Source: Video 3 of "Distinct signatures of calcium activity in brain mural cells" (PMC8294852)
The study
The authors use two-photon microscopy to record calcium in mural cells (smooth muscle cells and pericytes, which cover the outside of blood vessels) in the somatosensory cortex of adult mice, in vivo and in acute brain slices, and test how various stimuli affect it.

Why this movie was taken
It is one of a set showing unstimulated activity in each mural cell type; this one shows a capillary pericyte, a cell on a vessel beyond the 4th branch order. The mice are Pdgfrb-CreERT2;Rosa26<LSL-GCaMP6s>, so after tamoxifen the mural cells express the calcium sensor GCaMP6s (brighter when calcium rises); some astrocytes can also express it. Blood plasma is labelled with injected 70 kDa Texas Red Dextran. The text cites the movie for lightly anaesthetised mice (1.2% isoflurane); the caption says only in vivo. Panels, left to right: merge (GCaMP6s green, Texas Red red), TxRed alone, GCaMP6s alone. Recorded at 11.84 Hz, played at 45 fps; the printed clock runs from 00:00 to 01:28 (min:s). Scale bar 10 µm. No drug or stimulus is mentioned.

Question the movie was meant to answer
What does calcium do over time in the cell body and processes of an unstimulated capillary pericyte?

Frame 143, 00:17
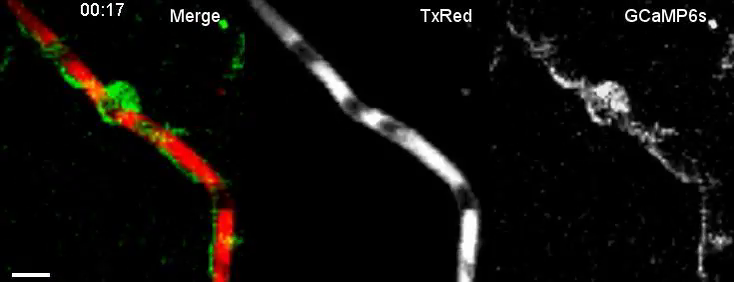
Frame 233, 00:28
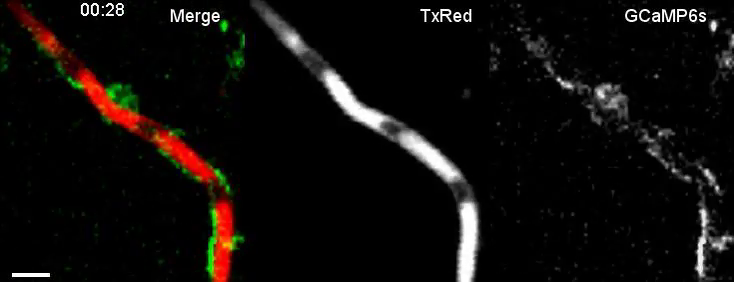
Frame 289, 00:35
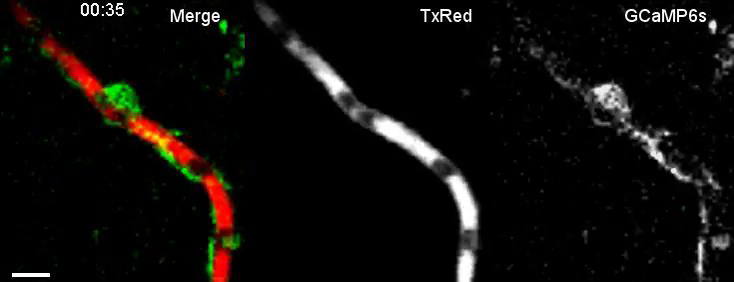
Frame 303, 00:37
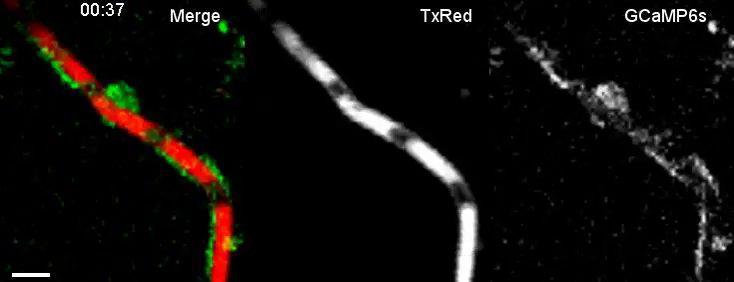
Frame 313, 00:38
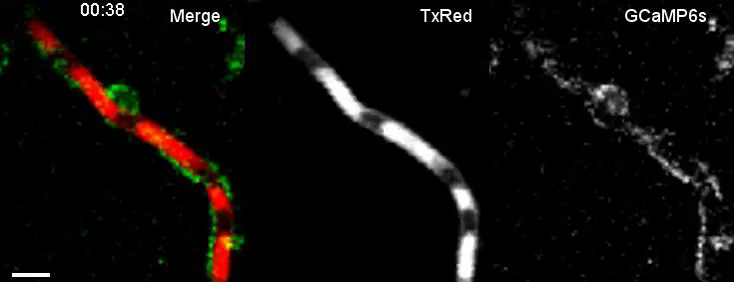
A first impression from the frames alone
The soma may accept a process signal only after a recovery time of about 3-4 s. The notes put variable transmission down to signal size or store refilling, but timing also sorts most cases. Far-side flares at 00:37, 00:44 and 01:16 came about 1-3 s after a somatic peak and were not followed by the soma. Flares near 00:29, 00:41 and 01:02 came roughly 3.5-7 s after one, and the soma rose with or soon after them. The closest somatic peaks, including the run at 00:59, 01:03 and 01:07, are also about 3.5-4 s apart. Inference: recovery of release channels or stores in the soma could gate entry. Two cases do not fit cleanly: the loop and far-side flare at 00:17 preceded a somatic climb only 2-3 s after the 00:15 peak, and a small far-side rise at 00:39 failed after 4-5 s, perhaps because it was weak.

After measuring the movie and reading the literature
Recovery time in pericyte cell body: unproven
In one brain capillary pericyte, calcium flares in one arm are sometimes followed by the cell body and sometimes not, but the 3-4 second recovery rule proposed to explain this is not distinguishable from what the cell body's own pulse spacing gives by chance, and 13 flares are too few to decide.

The question was whether a capillary pericyte's cell body refuses calcium signals from one process until 3-4 s after its own last pulse. The deciding experiment, many cells or paired stimulation, cannot be done with this movie. My best test would catch a true hard gate only 18% of the time, so the answer is "cannot tell".

What is seen, in one cell over 88 s: of 13 far-side flares, 5 are clearly not followed by the soma, 3 clearly are, and 5 are unclear (frames; kymograph). All five failures began within 3 s of a soma peak, as the reader noted. Of the three followers, two began at 1.5 and 2.5 s, inside the proposed window. The first depends on counting a small soma peak; with a stricter threshold only one of three breaks the rule, and soma peaks are then never closer than 3.5 s.

The soma's response does grow with elapsed time (rho 0.58). But just after a pulse the soma is falling, and later it is due to rise, so a trend is expected with no link at all. Sliding flare times along the recording gives rho 0.45 on average, p=0.30. Across six soma thresholds the real value always exceeds the null, with p 0.11-0.24. Some settings, mainly in the middle of the process, reach significance (6 of 54 for rho, 13 of 54 for the early/late difference). I judge selection by pulse spacing the likeliest account, about 60%, but this is not proven.

The far side shows no overall correlation with the soma beyond chance, while the near-side segment beside the soma does. The soma therefore has other partners, which complicates any simple transmission count.

I first favoured flares stalling before the soma. The region beside the soma rose little in 5 of 5 failures and more in 2 of 3 followers. However, that region and the soma rise together just as strongly at all times (rho 0.55, against 0.48 at flares), other bands overlap, and elapsed time predicts the soma better. Stalling is possible, not shown. Flare size does not predict outcome. Channel or store recovery was not measured.

The source paper already describes asynchronous soma and process signals and plots traces of what appears to be this cell in Figure 2C, without a timing rule in the parts read. The nearest known result is history-dependent entry of process signals into the soma of astrocytes; a pericyte version would be new only if demonstrated. I score it low.

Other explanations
1) Soma recovery gate of 3-4 s: for, 5 of 5 failures under 3 s and some settings at p 0.003-0.03; against, 1 or 2 of 3 followers inside the window and p 0.11-0.30 in the main tests. About 15%; a shorter recovery (1-2 s) is not tested.
2) Flares stall in the process before the soma edge: rise in the 3-4 um beside the soma is 0.01-0.18 in 5 of 5 failures, against 0.32, 0.42 and 0.14 in the 3 followers. Edge rise tracks soma rise (p<0.05 in 46 of 81 settings, median 0.048). But the same link holds at all times (rho 0.55, versus 0.48 at flares; trace r 0.68), so it may be blur or shared activity; edge rise predicts the soma less well than elapsed time (0.48 vs 0.66); and other bands overlap (junction ROI 0.37 at a failure, 0.33 at the 62.6 s follower; 23-26 um 0.41 at a failure, 0.44 at a follower). Possible, untested as a cause, about 20%, and compatible with the main account.
3) Flare size decides: rho 0.03, and one of the largest flares (51.1 s) fails. About 5%.
4) Ceiling or clipping: can hide a response at 67.4 s (soma level 0.94) and perhaps 44.9 and 51.1 s (0.60), not at 75.9 s (0.01). A contributor.

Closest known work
Nearest: PMC11089000 (opened, passages), astrocytes in vivo: process signals reach or fail to reach the soma depending on arousal and on activity in the previous 20 s, likened there to a refractory period. Same idea, other cell and longer time scale. PMC8294852 (opened, source): same cell type and apparently the same cell; asynchronous soma and processes, no gate. PMC10164186 (opened, passages): slice mid-capillary pericytes, 1-3 s propagating, spatially incoherent transients attributed to store release and Orai; no gate in passages read. PMC10754692 (opened, passages): model with absolute and cumulative refractoriness of IP3 calcium spikes. PMC4300085 (opened, passages): model of abortive and propagating waves. What would be left as new is only a seconds-scale gate in a pericyte, and that is not established here.

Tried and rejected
Less-clipped soma trace. 54 far-side detection settings plus near-side, bend and lower-process comparisons. Six soma-peak thresholds. Flare amplitude as predictor. Wave stalling at the soma edge as the main explanation: demoted after an all-times control gave the same edge-soma link. Planted-gate power tests: too little power. Other movies: unsuitable.

